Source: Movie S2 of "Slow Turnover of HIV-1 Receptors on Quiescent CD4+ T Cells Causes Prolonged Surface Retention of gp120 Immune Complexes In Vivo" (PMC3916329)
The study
The authors study resting (quiescent) human CD4+ T cells from blood, the HIV-1 receptors on their surface, and what follows when the HIV-1 envelope protein gp120 and patient antibodies attach to them as surface immune complexes.

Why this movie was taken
It is the immune-complex condition of a pair; the companion movie uses T cells coated with gp120 alone. Quiescent CD4+ T cells from healthy donors were pre-exposed to gp120 or inactivated HIV-1 (the caption does not say which; probably gp120), then to HIV-1 patient serum, and placed with cultured human macrophages, described as autologous in these assays. Macrophages are red (Orange-CMTMR dye) and T cells green (CFSE dye), overlaid on a transmitted-light DIC image. Single panel, confocal, 40x objective, one frame every 30 s; the printed clock runs from 0.0 to 124.5 min. No scale bar is given.

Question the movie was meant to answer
How do macrophages and T cells carrying surface immune complexes behave towards each other over about two hours?

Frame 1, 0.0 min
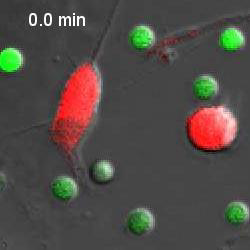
The system pairs a scavenger with a possible target: macrophages, loaded with CMTMR, and resting CD4+ T cells, loaded with CFSE. gp120 binds CD4 on the T cell, and patient IgG that recognises gp120 should then coat the surface with its Fc ends facing outward. Macrophages carry Fcγ receptors, and in other settings clustered IgG on a particle triggers Syk signalling, actin-driven cup formation and engulfment. They can also nibble off membrane (trogocytosis), hold a cell without eating it, or ignore it, as they normally do with healthy self cells. The movie tests which of these happens; the complexes themselves are unlabelled, so any role for them has to be inferred.

At the start, no capture is evident. The T cells are small, round and separate, with no polarised, crawling shapes, as expected of quiescent lymphocytes. One macrophage is elongated and anchored by long thin processes, with two T cells beside its tapered end; another is rounded, probably weakly spread, with a T cell just off its edge. A third extends a process whose tip lies against or very near a T cell. No CFSE signal is visible inside a macrophage, giving a clean baseline. The uneven CFSE brightness probably reflects dye loading or focal height.

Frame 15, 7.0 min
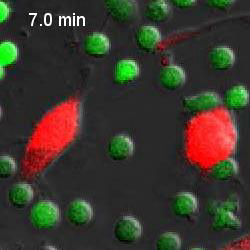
Macrophages are making their first firm contacts with T cells. The weakly spread macrophage stays smooth and round for the first few minutes, then roughens and bulges as T cells reach it. One sits against its lower edge by 6 min, and by 7 min another lies flattened along its upper edge. This fits actin-driven protrusion at an adhesive contact, perhaps Fcγ receptors engaging antibody on the T cell, but ordinary spreading or integrin adhesion could look the same. No CFSE is clearly enclosed, so this is contact, not engulfment.

The elongated macrophage slides its body toward its lower T cells while its opposite end narrows into a trailing process. Two neighbouring T cells shift in the same direction, possibly tethered to its leading process. The third macrophage's process tip now touches T cells.

T cell numbers rise mainly because cells are probably settling into focus. Most remain round; brief elongations may be movement or settling, and one irregular cluster may include a damaged cell.

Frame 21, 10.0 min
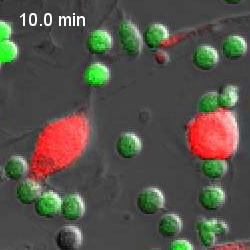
Macrophages are holding some T cells and letting others go, so adhesion is becoming selective, still without engulfment. The compact macrophage keeps one T cell on each side for the full three minutes. The upper T cell regains a rounder shape, and the macrophage retracts its bulges into a smooth outline, so the earlier roughening did not progress to a phagocytic cup. Another T cell approaches the lower one, touches by 8.5 min, then separates. Near the third macrophage's process, one T cell stays at the tip while its neighbour moves off.

The elongated macrophage pulls in its rear and thickens, probably by actomyosin contraction. T cells draw together into a chain at its leading tip, and a bright T cell travels to the end of its rear process. Because these cells stay round, they are probably being tethered or carried, though drift or slow crawling could contribute. Fcγ receptor binding to antibody would explain lasting holds, but integrins could too.

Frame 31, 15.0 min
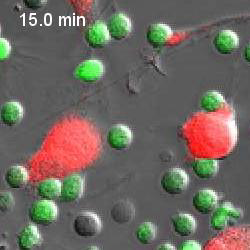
The elongated macrophage turns its narrow tip into a broad adhesive front and gathers T cells along it. Its contacting end widens into a thin, weakly dyed sheet, probably an actin-driven lamella, while the opposite end rounds up and draws away from its rear process. From about 11 to 12.5 min the sheet's edge overlaps one T cell. A second T cell closes in next, touches by 14 min and elongates at the contact, while the brighter one is left on the outer side. Fcγ receptor engagement could drive this spreading, but so could integrins or ordinary migration.

The compact macrophage keeps both T cells and, from about 12.5 min, raises a lobe beside the upper one, perhaps an early one-sided cup. The upper cell's neighbour, pale and out of focus at 11 min, settles into focus as a strongly CFSE-loaded cell and leaves by 13.5 min. The third macrophage's process thickens at its tip but holds the same T cell, so this tether is stable. The overlap is probably membrane lying over or under T cells: every CFSE-labelled cell is still outside.

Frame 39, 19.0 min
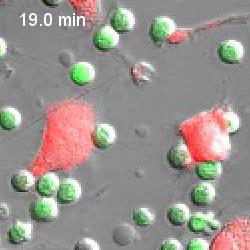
The compact macrophage has moved from simple holding to working on three T cells at once. A paler T cell that had been lying free between the two main macrophages reaches its lower side by 16.5 min and stays. Faint CMTMR signal covers that cell's contact side from then on, as expected of a thin macrophage lip over or under it, perhaps an early cup. The lobe noted before overlaps the upper T cell by 16.5 min, and the cell is then displaced around to the lobe's outer side by 19 min. The macrophage becomes angular, drawn out toward its contacts, which suggests cortical actin pulling at adhesions. Fcγ receptors could drive this, but integrins could too.

The elongated macrophage catches another T cell on its flank by 16.5 min and keeps it, while its broad front shrinks back to a narrow tip. The T cell stretched there rounds up again, so that spreading was transient. All the CFSE-labelled T cells still lie at least partly outside; no engulfment is complete.

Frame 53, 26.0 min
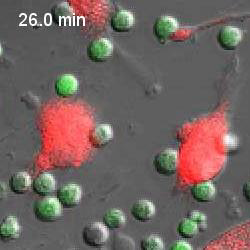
The compact macrophage has polarised and started to move, carrying its T cells along rather than swallowing them. Around 21.5 min it throws a thin, weakly dyed lamella past its lower contacts. The cell body flows in behind it over the next two minutes, leaving a drawn-out rear with trailing fibres, as expected when actin pushes the front and myosin pulls in the back. The lower T cell moves with it and stays round.

The paler T cell is partly overlapped at 21.5 min, but its full outline is back by 22.5 min while contact persists. The lip I called a possible early cup therefore looks more like passing lamella. The upper T cell sits in a notch in the macrophage's flank by 23.5 min; its CFSE then becomes hard to see, but the blur suggests it has left focus, so uptake or lysis can't be inferred.

The elongated macrophage keeps its flank T cell, and the brightest T cell reaches its rear edge. Durable adhesion, by Fcγ receptors or integrins, still outpaces engulfment.

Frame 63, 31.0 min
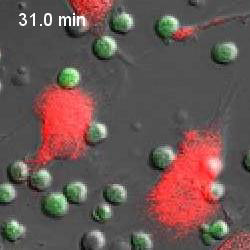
The compact macrophage is now crawling past its T cells while starting to wrap two of them. After a slow start it throws out a diffuse leading sheet by 28.5 min, and its body flows in and broadens by 31 min, consistent with actin-driven spreading. The lower T cell, once at the front, is left on its flank; by 31 min CMTMR signal curves around its contact side and its visible CFSE dims. The upper T cell shifts inside the macrophage's outline and gains a CMTMR rim. These are the strongest hints of phagocytic cups so far, perhaps Fcγ receptor-driven, but the upper cell's glare and blur mean it could be riding on top. The paler T cell stays round as the macrophage slides by, with contact now only marginal.

The elongated macrophage shifts toward the brightest T cell and meets it firmly, keeping its flank T cell. Two T cells at its opposite tip follow while their neighbours separate, which supports tethering over shared drift.

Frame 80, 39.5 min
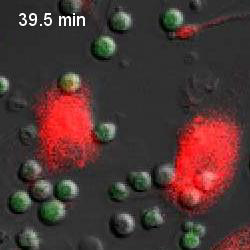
The compact macrophage takes its two T cells fully within its outline, either inside it or riding on top. Between 31 and 32.5 min it spreads past the lower cell, bringing it beside the upper one. The macrophage then contracts, turns and shifts its bulk back the other way, yet both round bodies stay within it, so they are firmly held. The lower cell's CFSE fades within a couple of minutes of being covered, and the upper cell's had faded before coverage. Both look blurred in transmitted light until about 37 min, and T cells elsewhere also dim by about a third. A change of height plus focus drift therefore explains the dimming better than phagosome acidification or lysis, and it cannot show uptake. The paler T cell stays attached, so its contact was firmer than I judged.

The elongated macrophage's brightest T cell gains CMTMR at the contact by 32.5 min, and the overlap spreads over more of it by 39.5 min. This suggests a partial cup or transferred macrophage membrane, possibly Fcγ receptor-driven. At the opposite end its tip retracts into a broad edge, leaving faint CMTMR around the tethered T cells, probably fine strands.

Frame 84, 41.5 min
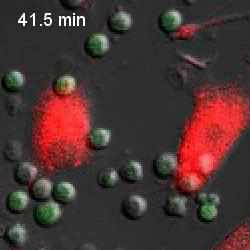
The compact macrophage polarises and crawls away with its two enclosed-looking T cells as cargo in its rear. Over two minutes its diffuse front advances and its tail narrows around them, consistent with actin-driven protrusion in front and actomyosin contraction behind. The dim central patch, probably the nucleus, lies ahead of them. Both T cells travel with the tail, and a thin CMTMR rim follows the lower one's outer edge. That strengthens the case for internalisation or a deep cup, though riding on top is still possible. The lower T cell keeps a faint mottled core, so its CFSE may not be fully lost.

The paler T cell stays attached outside and is pulled along. T cells behind the tail, near fine strands, draw closer to it, perhaps tethered by retraction fibres, though drift could contribute.

On the elongated macrophage, CMTMR over the brightest T cell shrinks toward the contact side by 41.5 min and more CFSE shows, so the partial cup isn't advancing, or the cell has rotated. Its flank T cell holds.

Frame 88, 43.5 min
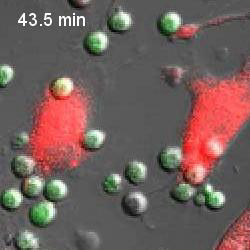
The compact macrophage keeps crawling and drags its T cells behind it. Its front fans into two corners, one drawn into a broad process, while both enclosed-looking T cells stay in the narrow tail. The lower one keeps its CMTMR rim and still shows CFSE mixed with CMTMR, which argues against complete lysis or quenching, though the whole image brightens. The upper one lies close to the flank edge, so riding on top isn't excluded. The paler T cell moves along, and those behind the tail follow it while the undyed cell nearby hardly shifts. That favours tethering over drift.

On the elongated macrophage, CMTMR signal spreads back across the brightest T cell, with faint macrophage edges on either side and CFSE retained. The earlier shrinkage was therefore temporary, and a cup, overlying membrane or trogocytic transfer all fit. Another T cell reaches its opposite flank by 43 min, and its flank T cell holds. Fcγ receptors could explain these attachments, but the frames can't identify the receptor.

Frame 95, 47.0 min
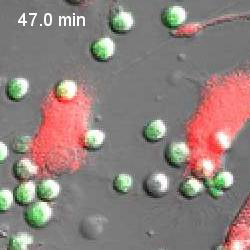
The compact macrophage is resolving its two competing corners into one direction of travel, still hauling T cells in its tail. By 44.5 min it pulls in the corner it had spread on the near side, leaving fine fibres behind, and its body narrows as it moves toward the remaining front. Actomyosin contraction would explain this loss of a failed protrusion.

Both enclosed-looking T cells go with it. The lower one keeps its round outline and CFSE shows more clearly, although the image brightens overall, so lysis or strong acidification looks less likely. The upper one comes to the flank edge and bulges there, making attachment on the surface as plausible as internalisation. The paler T cell follows.

The undyed cell and a free T cell also move this time, so drift was dismissed too readily, though the T cell elongates briefly and may be crawling.

The elongated macrophage narrows but keeps its brightest and flank T cells; the partial cup has not closed.

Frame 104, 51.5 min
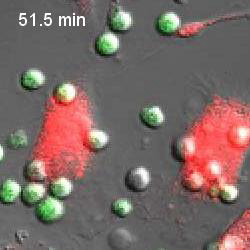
The compact macrophage reverses polarity and spreads its former rear over the T cells it had been towing. Until about 49 min its old front stays extended, then it draws back quickly and leaves fine fibres. The tail widens, with diffuse CMTMR signal beyond it by 51.5 min, as expected if actin assembly moves to the contact-rich end while myosin retracts the other. The direction I thought resolved was therefore short-lived.

CMTMR first tints the paler T cell's contact side at 48.5 min, then covers much of it as its CFSE fades. From 50 to 51 min it also spreads over a T cell behind the tail and begins to overlap the irregular cluster. Recruiting several cells at once suggests cup formation, perhaps Fcγ receptor-driven. The upper T cell moves inward from the flank with a CMTMR rim, favouring enclosure, though overlying membrane remains possible.

The elongated macrophage keeps its brightest and flank T cells without closing around them.

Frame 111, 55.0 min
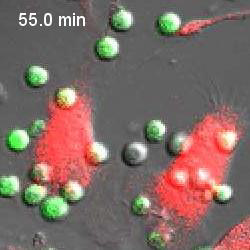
The compact macrophage commits to its reversal, sweeping its new front past the T cells it had been towing. A diffuse sheet spreads from its former tail by 53 min, and the body flows into it by 55 min while the opposite end tapers and leaves retraction fibres. This is consistent with actin-driven protrusion and actomyosin contraction behind it.

The T cell formerly behind the tail now lies fully within the outline beside the lower one, and the irregular cluster is largely covered; its attached neighbour stays outside. This could be enclosure or passage beneath or above the cells. The paler T cell is uncovered again and shows faint CFSE, so its earlier coverage was not a closing cup. The upper T cell keeps its CMTMR rim but shows more CFSE, arguing against lysis.

The elongated macrophage extends CMTMR over the contact sides of its flank T cell and one lower T cell by 55 min, perhaps Fcγ receptor-driven, but neither is enclosed. A fainter T cell reaches its other flank.

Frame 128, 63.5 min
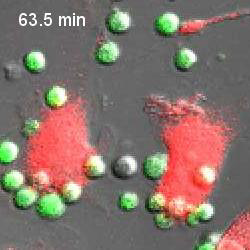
The compact macrophage flips polarity again, and its reversal exposes T cells that had seemed enclosed. Its front advances until about 59 min and reaches a small, faint T cell. By 62 min that end has narrowed into a tail while the opposite end broadens, then throws up ruffled, CMTMR-labelled folds by 63.5 min, consistent with actin-driven protrusion there and actomyosin contraction behind.

Two enclosed-looking T cells collect in the new tail. One emerges at its edge with visible CFSE, and the irregular cluster also regains CFSE, while the small T cell is pulled along. The re-emerging cell was therefore probably overlain, riding on the macrophage or held in an open cup, rather than sealed inside. The upper T cell slides rearward, keeping its CMTMR rim. The paler cell loses its overlap but stays attached.

The elongated macrophage uncovers the T cell at its tapered end and covers more of one beside its broad edge. Thus grip persists while coverage is reversible; Fcγ receptors could maintain it, but integrins could too.

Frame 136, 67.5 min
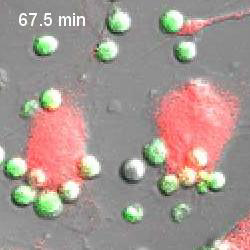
The compact macrophage turns its ruffled end into a stable front and pulls its tail in, exposing more of the T cells it had covered. Its folds persist until about 65.5 min, then merge into a broad lamella that keeps a ruffled ridge at its edge as the body flows forward, consistent with actin-driven protrusion and actomyosin contraction behind. By 65 min, before the image brightens overall, the second enclosed-looking T cell protrudes from the tail, round and with CFSE. It too was probably overlain or held in an open cup; its remaining CMTMR could be clinging macrophage membrane or trogocytic transfer. Only the upper T cell still looks enclosed, and it may be riding on top.

The cluster follows the tail, and the paler T cell keeps its grip. The small, faint T cell is left behind by 65 min, so its tether failed under traction. Fcγ receptors or integrins could explain the lasting attachments.

The elongated macrophage narrows but keeps most of its T cells; the fainter one on its flank slides away from its edge.

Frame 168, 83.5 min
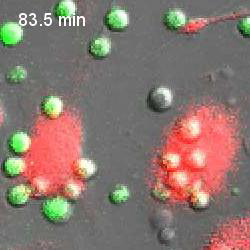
The compact macrophage stops travelling and spreads back over the T cells it had just exposed, giving the most extensive and lasting coverage so far. Between 70 and 73 min its retracting tail widens past the lower T cells. CMTMR then rims the paler T cell, which has ridden on its flank for an hour and lies wholly within the outline by 83.5 min. Four round T cells now sit inside that outline, with the cluster still protruding at its edge. Actin-driven cup extension, perhaps through Fcγ receptors, would explain this. Sustained coverage strengthens the case for phagocytosis, but earlier coverage reversed, and these cells could still be on or under the macrophage.

The spreading margin also reaches the small, faint T cell that had been left behind: it touches by about 74.5 min, is overlain by 77 min, and then stays at the margin, so a failed tether can be re-made. An undyed cell beside the macrophage is never covered, and a free T cell touches around 78 min then leaves, so capture is selective.

The elongated macrophage draws CMTMR further over two lower T cells and gains a new flank T cell, while its largest T cell stays uncovered.

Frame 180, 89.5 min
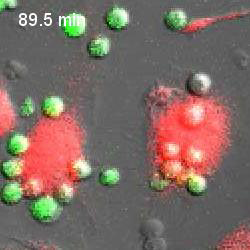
The compact macrophage keeps all four T cells within its outline while starting a new front at the opposite end, so coverage now survives renewed motility. It rounds up and shifts away from its cluster end. By 86.5 min a faint, ruffled CMTMR-labelled sheet appears beside the undyed cell, and it thickens by 87.5 min, consistent with actin-driven protrusion. The four T cells travel with the macrophage. CFSE fades in the paler cell, nearest the new front, but strengthens in the lower one, and T cells outside hold theirs. Differences in height under or over thick, strongly dyed cytoplasm explain this as well as phagosome acidification does, so CFSE cannot decide whether any cup has closed.

At the retracting end, the cluster's larger T cell regains CFSE and bulges outward, so it is held but not engulfed.

The undyed cell touches the macrophage from about 85.5 min and slides along its edge without being covered. Having previously lacked sustained contact, it was weaker evidence for selectivity than I implied.

The elongated macrophage keeps its T cells, but one lower cell is less covered by 89.5 min, so its partial cups still aren't closing.

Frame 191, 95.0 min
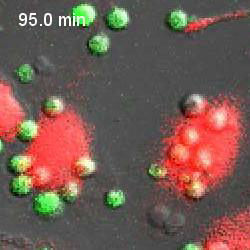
A T cell held at the elongated macrophage's tapered tip, once its brightest, abruptly loses about two-thirds of its CFSE between 91.0 and 91.5 min. Its neighbours keep theirs, and the cell stays round, sharply outlined and attached. So fast a loss suggests that its membrane became leaky and soluble labelled protein escaped; a small change of focus is less likely. The macrophage may have caused it, but so could imaging stress or a death already under way.

The compact macrophage abandons its new front and extends its coverage to the cluster it had been holding. The ruffled sheet is gone by 90.5 min; the body then elongates and advances more slowly beside the undyed cell. All four T cells stay inside its outline, and the one nearest the cluster moves deeper, so they are held firmly, though closure remains unproven. From about 93 min, CMTMR spreads over the cluster's larger T cell and its CFSE dims, consistent with an actin-driven cup, perhaps through Fcγ receptors; the small, faint T cell at the margin is still outside. The undyed cell gains CMTMR at its contact side and settles into the flank, so it is adhering, which further weakens it as evidence for selectivity.

The elongated macrophage brings one lower T cell almost wholly within its outline by 95 min. A flank T cell comes to lie between it and a neighbouring macrophage that spreads closer, possibly contacting both.

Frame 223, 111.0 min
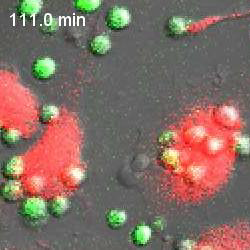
The compact macrophage turns as it crawls, and this again shows that much of its coverage is reversible. Until about 103 min it moves little. By 105.5 min its CMTMR-labelled body spreads past the cluster and its attached cells swing around together, probably because actin-driven spreading at a new front reorients the macrophage.

Of its four covered cells, the paler T cell reaches the edge by 108.5 min and bulges out with CFSE at 111 min, after roughly half an hour within the outline. Even long coverage therefore need not mean closure, and the earlier fading of its CFSE was reversible. The other three remain within the outline, possibly engulfed. The cluster's larger T cell also regains CFSE from 97.5 min, so its cup didn't close. The small, faint T cell at the margin separates, then is recaptured by 108.5 min. The undyed cell becomes largely covered; if it is a dead cell, antibody-independent clearance could explain this.

The elongated macrophage loses the T cell shared with its neighbour by 103 min and uncovers one lower cell. It wraps further around another and keeps its covered one, so capture, perhaps Fcγ receptor-mediated, continues without uniform engulfment.

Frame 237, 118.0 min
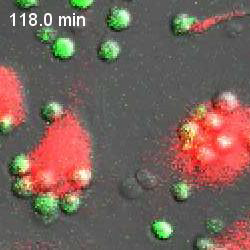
The compact macrophage is back to hauling its captured cells, without completing uptake of most of them. From about 113.5 min its body draws in on the trailing side and shifts away, leaving a diffuse CMTMR-labelled margin, consistent with actin-driven advance and actomyosin contraction behind. The three covered T cells keep their arrangement and stay inside the outline, so phagocytosis remains possible for them. The re-emerged paler T cell stays at the flank. The cluster's large T cell and the small recaptured one swing further around the edge, keeping mixed CMTMR and CFSE, which fits a shallow cup or membrane transfer. The undyed cell protrudes again by 118 min, so its coverage was not clearance. A free T cell reaches the trailing margin, but drift could have brought it there.

The neighbouring macrophage withdraws, while the T cell between it and the elongated macrophage stays on the latter's narrowed tip. This is the cell that lost most of its dye earlier, so a probably damaged cell is still gripped but not eaten. One lower T cell gains CMTMR at its contact side and another is less covered: capture, perhaps Fcγ receptor-mediated, still exceeds engulfment.

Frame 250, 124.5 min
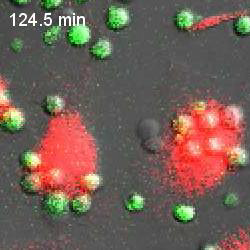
The macrophages end the movie still gathering T cells and holding on to them, with uptake unproven for most. The compact macrophage draws sideways into a rounder body, and its three covered T cells move with it in the same arrangement. The upper one has been within its outline since about 32 min and the other two since about 73 min, so phagocytosis remains most plausible for these. The re-emerged paler T cell stays on its flank with CFSE, and the cluster keeps mixed CMTMR and CFSE. CMTMR spreads back over the undyed cell. The free T cell at the trailing margin moves away, so that was a passing encounter.

The elongated macrophage shifts with its whole set of T cells, including the one at its tip, without clear further engulfment. Its neighbour draws its edge over one T cell and captures a brighter one by about 120 min, whose contact side later gains CMTMR, suggesting a shallow cup or membrane transfer.

Over two hours, durable capture with reversible coverage is the main behaviour. In the gp120-alone companion, macrophages touch many T cells and keep one for over half an hour, but none there loads up with covered cells. This supports a role for antibody, probably through Fcγ receptors, although one field per condition is thin evidence.

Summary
Gp120 binds CD4 on resting T cells, and patient IgG should then coat it with Fc ends facing outward, where macrophage Fcγ receptors can bind. The movie shows macrophages gathering such T cells and rarely letting go, while covering them only partly or reversibly. At 0 min all T cells are separate and round. Firm contacts form by 6–10 min, and by 26 min both main macrophages hold several T cells. The compact macrophage then crawls, reversing polarity around 49–53 and 62 min, and tows its T cells along. Its advancing lamella covers T cells, and its retraction exposes some again with CFSE intact (62–65 min). Coverage is broadest at 83.5 min, with four T cells within its outline. One, the paler cell, re-emerges by 108.5–111 min after about half an hour. Three still look enclosed at 124.5 min: one covered since about 32 min, two since about 73 min. The elongated macrophage keeps a rim of T cells, most of them partly exposed. Most T cells therefore stay round and CFSE-positive while gripped, which fits adhesion with shallow cups, possibly with membrane nibbling (trogocytosis), better than efficient phagocytosis.

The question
The movie answers it partly. It clearly shows that macrophages capture T cells actively, accumulate them and hold them for tens of minutes to more than an hour (26, 47, 83.5 and 124.5 min), while the T cells stay largely passive and round. Tethered cells moving with a crawling macrophage support real adhesion (41.5–47 min), although some shared drift occurs. In the gp120-alone companion, T cells collect near macrophages and one is held for over half an hour, but no macrophage loads up with covered T cells. The share of CFSE area under strong CMTMR climbs from about 1% to 30% here and stays below 10% there. Antibody therefore probably promotes capture and coverage, but this is one field each, with different macrophage shapes and dye brightness, and Fcγ receptors were not blocked. Engulfment is unresolved: the three covered cells could be inside, above or below the macrophage, and their dim CFSE can't decide, because focus also changes it. Trogocytosis is plausible, but CFSE labels mainly intracellular protein and can't follow the loss of surface CD4 or gp120.

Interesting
1. Most T cells keep their dye through repeated coverage and exposure (62–65, 108.5–111 min), but one held T cell loses about two-thirds of its CFSE within 30 s (91.0–91.5 min) without being enclosed. Cups may stall because IgG is too sparse, because "don't-eat-me" signals such as CD47 oppose closure, or because soft targets favour nibbling: with antibody-coated Jurkat T cells, nibbling was common and full phagocytosis rare at 1 h, and low cortical tension favoured nibbling [PMC12716991]. The sudden loss suggests membrane leakage, but a T cell in the companion dims abruptly too, so antibody need not be the cause. I am fairly confident of the reversibility, but not of either cause. Tests: z-stacks with an outside-only T-cell label and a death dye, CD47 blockade, and graded antibody density.

2. CMTMR persists at T-cell contact sides, including on cells that have re-emerged (65, 118–124.5 min). It could be overlying macrophage membrane or transfer to the T cell; T-cell surface could move the other way. Transfer to the T cell has a precedent: macrophages pass membrane patches carrying the Fcγ receptor CD32 to resting CD4 T cells, and T-cell-reactive antibodies enhance this [PMC11031382]. Confidence is low, since overlap in a single plane looks the same and CMTMR is mainly a cytoplasmic dye. Tests: membrane dyes plus labelled CD4, CD32, gp120 and IgG, then flow cytometry of separated T cells, with Fcγ receptor blockade.

3. The compact macrophage repeatedly reverses polarity, once spreading toward the T cells in its tail (49–53 min). Receptor engagement might recruit actin assembly there, but spontaneous turning is equally possible. Confidence is low, from one cell. Tests: image F-actin and Syk activity, and compare reversals with uncoated T cells.

